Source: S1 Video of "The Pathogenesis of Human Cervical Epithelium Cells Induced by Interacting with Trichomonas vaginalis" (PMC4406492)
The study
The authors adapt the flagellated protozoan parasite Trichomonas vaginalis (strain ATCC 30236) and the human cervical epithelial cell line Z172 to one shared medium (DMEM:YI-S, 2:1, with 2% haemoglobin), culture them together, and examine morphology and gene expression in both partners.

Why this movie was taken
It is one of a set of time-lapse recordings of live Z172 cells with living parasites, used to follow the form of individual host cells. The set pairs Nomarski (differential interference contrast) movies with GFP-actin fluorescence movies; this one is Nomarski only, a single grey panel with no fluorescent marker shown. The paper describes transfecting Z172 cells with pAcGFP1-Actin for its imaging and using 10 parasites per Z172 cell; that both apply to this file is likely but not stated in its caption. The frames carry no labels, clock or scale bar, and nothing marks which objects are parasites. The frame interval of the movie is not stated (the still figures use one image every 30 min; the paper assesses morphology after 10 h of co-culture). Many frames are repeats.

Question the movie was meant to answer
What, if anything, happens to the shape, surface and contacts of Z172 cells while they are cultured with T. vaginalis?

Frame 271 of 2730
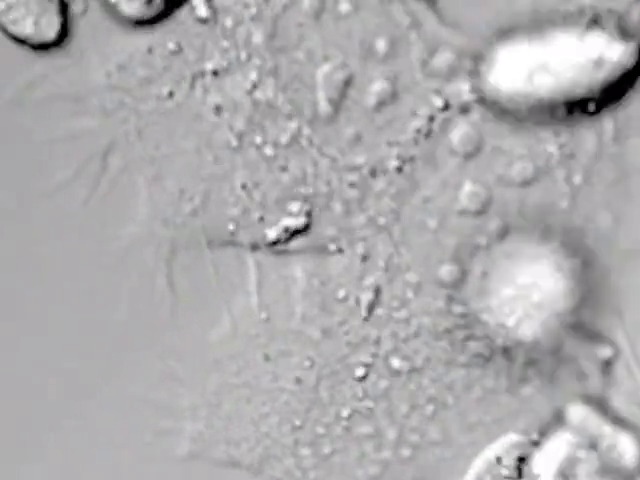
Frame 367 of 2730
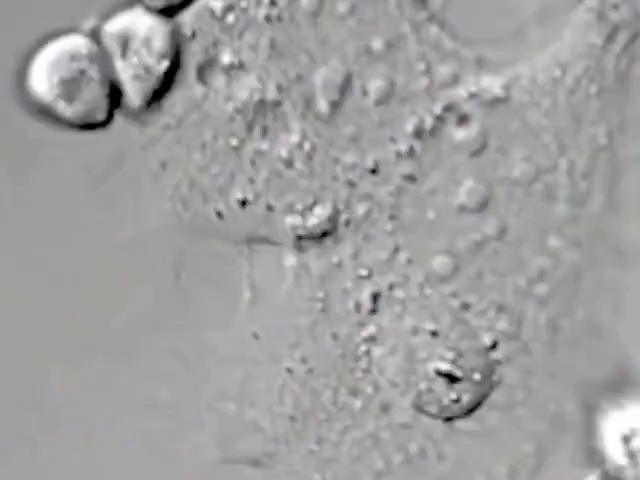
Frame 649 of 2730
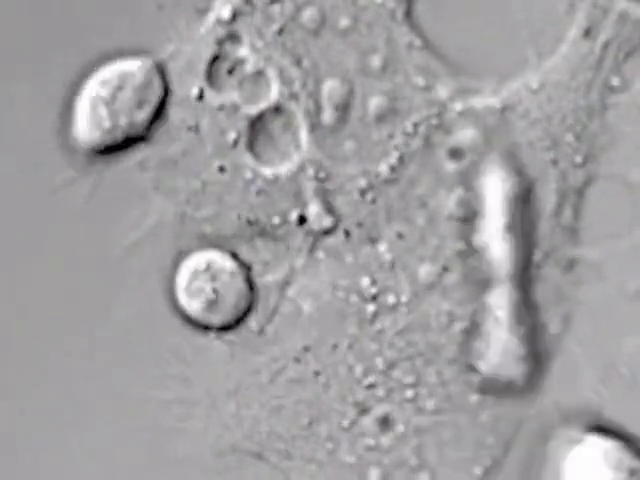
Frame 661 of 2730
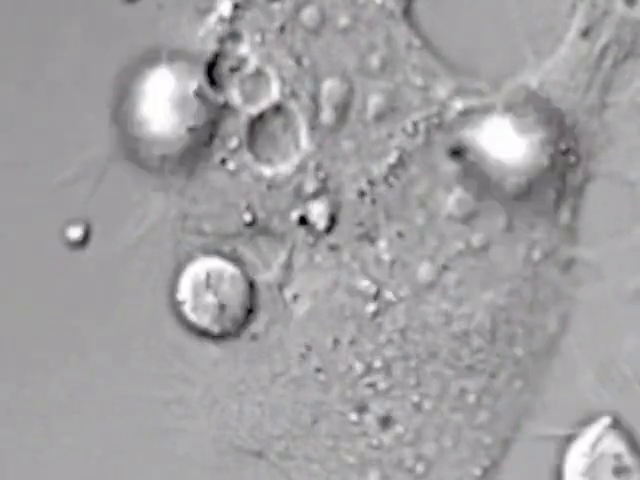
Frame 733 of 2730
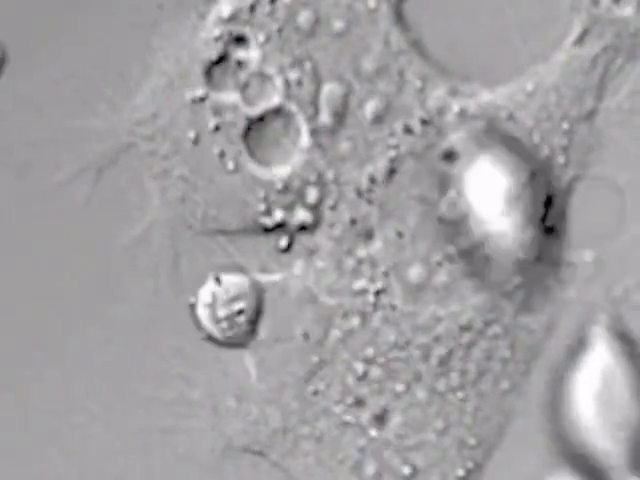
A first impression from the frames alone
A flattened, probable parasite crosses a living host cell's territory and emerges rounded in the gap. Seen: a thin, rimmed, granular disc lies within the lower cell's outline (367-455), moves toward the notch (530), pushes a smooth flat lobe beyond the edge (605) and is a round refractile cell in the gap by 649. Earlier notes record a dip in host GFP-actin moving with it in the paired movie. Inference: it travels between host and substrate, or less likely in a deep dorsal groove or inside the cell. Movement beneath an attached epithelial cell would be a way to weaken adhesion without lysis. The lower cell's outer edge draws in during and after the transit.

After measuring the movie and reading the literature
Flattened parasite crosses a living human cell's footprint
In one recorded event, a Trichomonas parasite squashed into a thin disc crawled across the footprint of a living human cervical cell, possibly underneath it, with the cell's actin signal dimming where it lay and filling back in after it left and rounded up at the cell's edge.

This is one event: one parasite, one host cell, one field. The decisive test, optical sections with both membranes labelled, cannot be made from these files, so the crossing is seen but the surface it used is inferred.

After a cut between frames 361 and 366, a thin, sharply rimmed disc with moving granules sits in the lower Z172 cell. It crawls past the nucleus, turns to the notch between the two cells, sends a smooth flat lobe beyond the host margin at 586-621, and rounds into an ordinary refractile parasite by 641. The disc is therefore the parasite that ends up in the gap.

In the paired GFP-actin movie a dark hole travels with it, at about half the later local signal, and is gone when it leaves. On the path, signal falls from about 150 to 71-78 and later reads 170-184; a nearby off-path patch stays at 125-142. The nucleus and upper cell also brighten over the film, so the late values show refilling but not full recovery. The hole is at first larger than the disc and sometimes extends ahead of it. Parasites lying over the host do not dim it (16 samples, median 1.04, range 0.94-1.43), which excludes shading.

Passage between host and dish fits best (about 65%). The disc is crisp where overlying parasites are blurred; a host strip still separates it from the gap at 581; dim host signal overlies part of the lobe; a thin flap remains after rounding. A compartment inside the cell (18%) or a deep dorsal groove (13%) remains possible, and the host strip would also suit an enclosed parasite. Entry was not recorded.

Loosened adhesion without lysis is not supported. The right edge draws in slowly, the left edge advances, the footprint stays at 57,000-60,000 px, and there is no adhesion marker.

There is no independent repeat in five other movies. S5 overlaps this field and shows the same disc; in S3 another parasite wedges a flat lobe between two host cells, which is related but not a transit.

The paper prints late stills in Figs 2A-D and 3A-D with arrows at the cell gap; the text read does not mention a parasite beneath or within a cell. The nearest independent paper opened, PMC9810166, films amoeboid migration on glass and anchoring to host cells, without passage beneath one in the passages read. Six searches found no such report, but they cover open papers only, and older electron microscopy remains unchecked.

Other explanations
1. Inside the host cell, in a vacuole or trans-cellular tunnel, later released: about 18%. For: the actin hole and the host strip ahead of the lobe. Against: changing amoeboid outline, no actin-bright ring around it, no visible disruption on exit.
2. Deep groove on the upper surface: about 13%. For: it would also thin the host and dim GFP. Against: parasites seen on top are tall, blurred and cause no GFP loss, though those were not flattened ones, so the control excludes shading better than it excludes a groove; the lobe emerges flat at substrate level.
3. Host organelle, with the gap parasite arriving from the medium: under 2%; frames 581-641 show continuous emergence and rounding.
4. Shading or imaging artefact: under 2%; overlying parasites do not dim the signal. The cut explains the sudden appearance at 366, not the later motion.

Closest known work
Nearest opened: PMC4406492 (source) prints stills of this very event in Figs 2-3 without describing it. Nearest independent paper opened (by passages): PMC9810166, time-lapse of adherent T. vaginalis anchored to vaginal epithelial cells and migrating on glass, with general statements that trophozoites may breach epithelial barriers. Same: amoeboid migration and host contact. Differs: no movement beneath a cell in the passages read. PMC10434240 (opened by passages): actin-dependent amoeboid migration of an adherent isolate; no sub-cellular passage in the passages read.
Abstract openings only: PMC9696988 (cell detachment with focal-adhesion labelling) and PMC10747464 (tight adhesion to inert substrate).
Left as new: one filmed transit of a flattened parasite across a living host cell's footprint with a matching moving actin hole. Older electron microscopy of trichomonads between or under epithelial cells is a recalled lead I could not test.

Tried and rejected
Independent repeat in S5: rejected, same field and same disc. Shading by the parasite: rejected with 16 overlying-parasite samples. Appearance at 366 as an entry event: rejected, it follows a recording cut. Transit causing retraction: not supported, footprint unchanged, movement one-sided and already under way. Full recovery of host actin: not claimed, because GFP display brightens in the nucleus and upper cell too. Nucleolus shift as proof of a position under the nucleus: small, not decisive.

